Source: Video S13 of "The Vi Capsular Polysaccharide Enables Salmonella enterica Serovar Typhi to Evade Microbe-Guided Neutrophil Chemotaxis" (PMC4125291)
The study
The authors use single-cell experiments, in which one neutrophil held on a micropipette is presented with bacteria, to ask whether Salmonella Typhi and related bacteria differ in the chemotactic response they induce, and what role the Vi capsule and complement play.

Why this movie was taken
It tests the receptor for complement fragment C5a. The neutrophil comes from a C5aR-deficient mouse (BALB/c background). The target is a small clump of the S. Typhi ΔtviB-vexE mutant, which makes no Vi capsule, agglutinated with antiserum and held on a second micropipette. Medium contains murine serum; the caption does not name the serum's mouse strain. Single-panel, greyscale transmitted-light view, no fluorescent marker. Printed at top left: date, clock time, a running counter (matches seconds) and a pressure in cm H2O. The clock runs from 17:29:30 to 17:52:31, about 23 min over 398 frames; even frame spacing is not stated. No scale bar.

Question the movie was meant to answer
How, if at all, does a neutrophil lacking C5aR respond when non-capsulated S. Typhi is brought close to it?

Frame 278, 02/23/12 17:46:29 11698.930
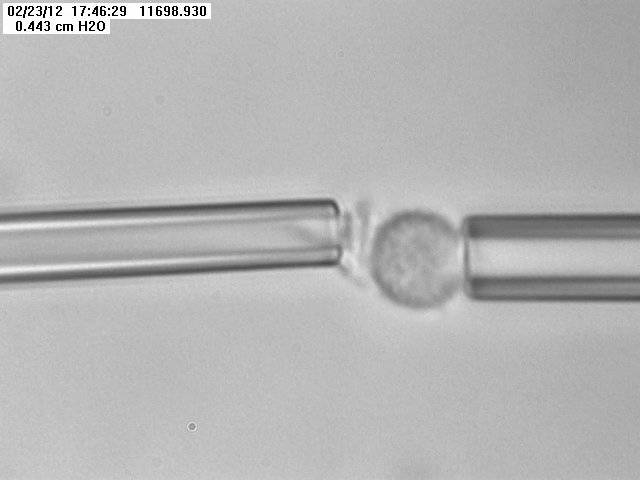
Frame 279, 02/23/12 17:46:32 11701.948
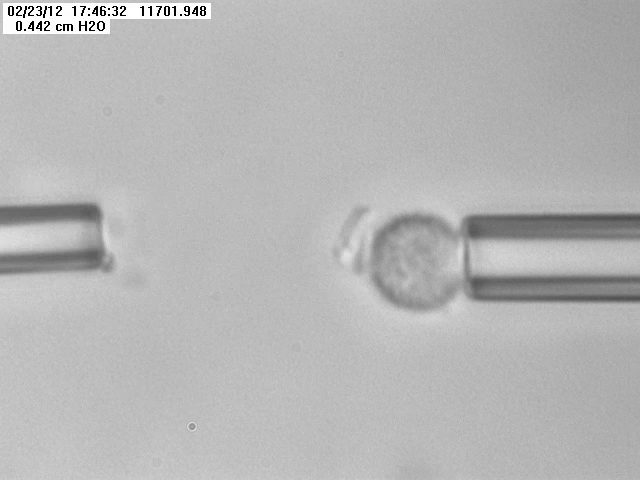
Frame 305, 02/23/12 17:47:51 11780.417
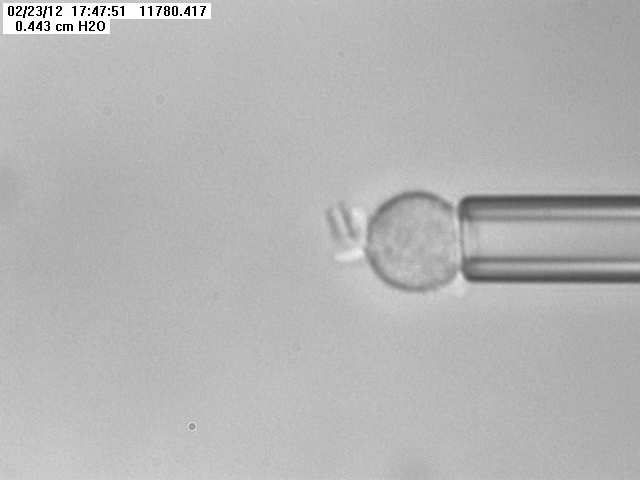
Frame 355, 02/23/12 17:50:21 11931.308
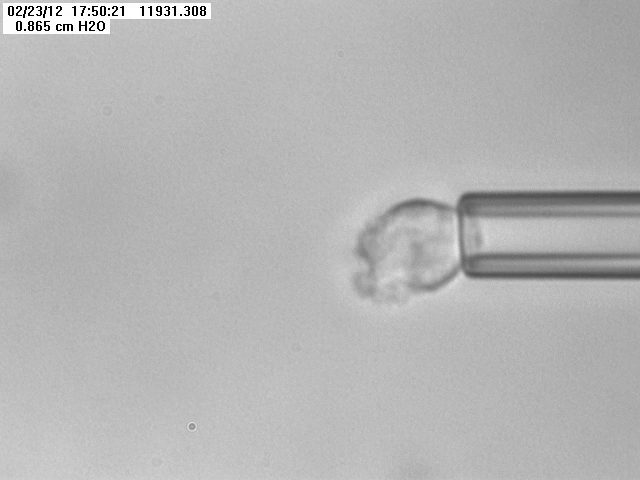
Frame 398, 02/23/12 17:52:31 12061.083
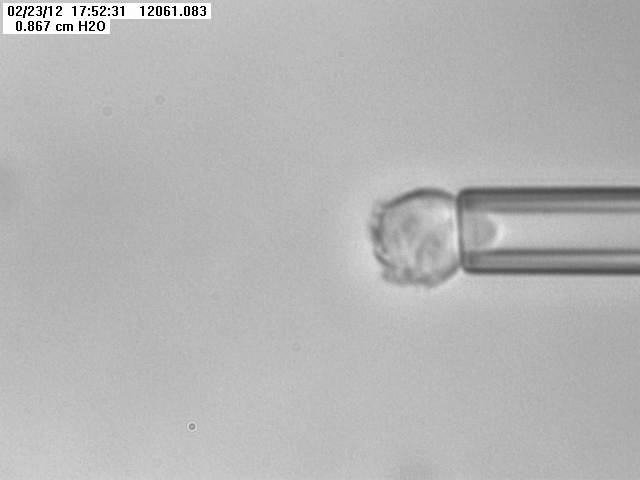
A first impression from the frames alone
The contact response is a bulky, pedestal-like lobe that carries the bacteria outward and sideways before drawing them in. Seen: at 17:49:03 the rods sit at the upper front of the cell. By 17:49:39 a thick, irregular lobe roughly half a cell diameter across projects from the lower front, with dark rods at its far edge, slightly farther from the cell centre than before. By 17:50:46 the rods are merged into a broad front, which then compacts. Known: in single human neutrophils, antibody-coated targets are typically taken in by thin, close-fitting cups with little outward push, whereas some other targets, such as zymosan, are first pushed outward on a broad pedestal. Inference: the push-out-then-pull-in shape of this uptake, by a cell without C5aR and of an antiserum-agglutinated clump, looks more pedestal-like than a pure Fc-receptor cup. It may therefore report which opsonin receptor dominates (C3 fragments versus IgG). A clump that simply pivots on its tether, or several overlapping cups around individual rods, could look similar.

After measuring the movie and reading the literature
Neutrophil lobe sweeps a tracked rod sideways
In one mouse neutrophil lacking the C5a receptor, a thick lobe grows over a small clump of touching bacteria, and the one rod that can be followed is swept sideways along the cell without a measurable outward push; the drawing-in overlaps with the experimenter doubling the holding suction.

What is missing comes first. This is one cell and one uptake event, and only one rod of at least three can be tracked. No focal stack, actin marker or receptor block exists for it, so mechanism is untested.

The first reader saw a C5aR-deficient neutrophil grow a thick lobe that carried bacteria outward and sideways, then pulled them in, and read it as a zymosan-like pedestal that might report the dominant opsonin.

The lobe is real. After hand-over the clump tumbles on its tether for about two minutes. Around frames 322-330 granular cytoplasm wells up at the foot of the lower rod, the dark cell rim opens there, and by frame 344 a broad lobe covers the lower front.

The outward push is not seen in the trackable rod. From frame 330 to 346 it stays 77-80 px from the fixed cell centre while sweeping about 41 px along the edge; from the moving body it goes from 83 to 80 px. The tracker recovers simulated pushes exactly. At an inferred 0.07 um per pixel, any push is about 0.2 um, against 1.03 um published for zymosan and 0.12 um for antibody-coated targets. Against this reading, the lower rod is hidden in the lobe, whose rim advances 10-13 px, about 0.7-0.9 um. A push on that rod is not excluded.

The drawing-in is confounded. Holding pressure rises from 0.443 to 0.866 cm H2O over frames 347-349 as the contour starts to recede, although the rod turns back one frame before the step.

The opsonin reading is not supported. Purified C3b and IgG beads are taken up with the same shape and no push-out, while neutrophils of patients with chronic coccidioidal infection do push out antibody-coated beads. Push-out therefore does not separate these receptors, and the target carried rabbit anti-O9 serum in a medium containing mouse serum.

Of five comparison movies, one wild-type cell makes a bulky contact lobe (S12), and one C3-deficient cell in C3-deficient serum does not engulf its clump (S9), with unequal contact. Three were not scored.

Fig 3E, the source figure for this experiment, shows a different, pre-contact recording, and the passages read describe only absent chemotaxis. The nearest known result is uptake of zymosan without chemotaxis by human neutrophils in heat-treated serum. What is left as new is one example in a C5aR-deficient mouse cell with agglutinated S. Typhi. I read it as ordinary contact-triggered engulfment, about 65% likely.

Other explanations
1. Zymosan-like pedestal that pushes at least part of the clump out (about 0.2). For: thick lobe; outer rim advances 10-13 px; lower rod untracked. Against: 1 of 1 trackable rods is pushed no more than about 0.2 um, versus 1.03 +/- 0.3 um published for zymosan and 0.12 +/- 0.14 um for antibody-coated targets; those targets are spheres, not tethered rods.
2. Several overlapping cups on separate rods (about 0.3, overlaps the favoured account). For: irregular granular lobe with a dark internal line at f341-348. Against: one continuous base. Cannot be settled without a z-stack.
3. Clump only pivots, no cell lobe (<0.05). The dark body rim opens and cell texture enters the lobe.
4. Drawing-in driven by raised suction (about 0.3 as main cause, about 0.6 as contributor). For: pressure doubles over f347-349 as the contour starts to recede; in S12 it steps 0.58, 0.82, 0.98 during compaction. Against: the rod turns back one frame before the step; bacteria merge into the front.
5. Lobe shape reports C3 versus IgG (about 0.07). No receptor or opsonin test can be run on this movie. Against: C3b and IgG beads give indistinguishable shapes without push-out; mouse macrophage CR3 gives both sinking and cups.
6. Drift or focus artefact (<0.05): pipette-aligned, tracker control exact.

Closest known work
Nearest: PMC3551912 (passages opened): human neutrophils engulf zymosan, with a pedestal, in 52 C-treated serum where chemotaxis is gone. Same: uptake on contact without chemotaxis, single-cell pipette assay. Differs: human, fungal target, heat-treated serum. What is left as new: one example in a C5aR-deficient mouse neutrophil with antiserum-agglutinated S. Typhi.
PMC3029235 (passages opened): push-out 1.03 um zymosan, 0.12 um antibody targets; here the lobe is thick but the tracked rod is not pushed.
PMC9822988 (passages opened): purified C3b and IgG beads give the same cup without push-out; serum-opsonised zymosan and fungi push.
PMC4466529 (passages opened): pedestals on Coccidioides; neutrophils of patients with chronic coccidioidal infection push out antibody-coated beads (0.56 um).
PMC7948798 (passages opened): mouse macrophage CR3 mediates sinking and ruffle-derived cups.
PMC5476428 (abstract opening only): phagocytosis independent of chemoreceptor sensing, Dictyostelium.

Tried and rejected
Gradient-threshold segmentation ran into background; replaced by local-variance contours after pipette alignment. Free-radius circle fits were unstable (42-53 px); a fixed-radius rim fit was used. Outermost-contour distance was rejected as the push-out measure because it mixes rods and lobe, but it is reported because it goes against my reading. S12 could not be a push-out control: its clump was pipette-held when the lobe formed. Not done: tracking the lower rod (lost in the lobe), z-stacks, receptor or opsonin blocking.

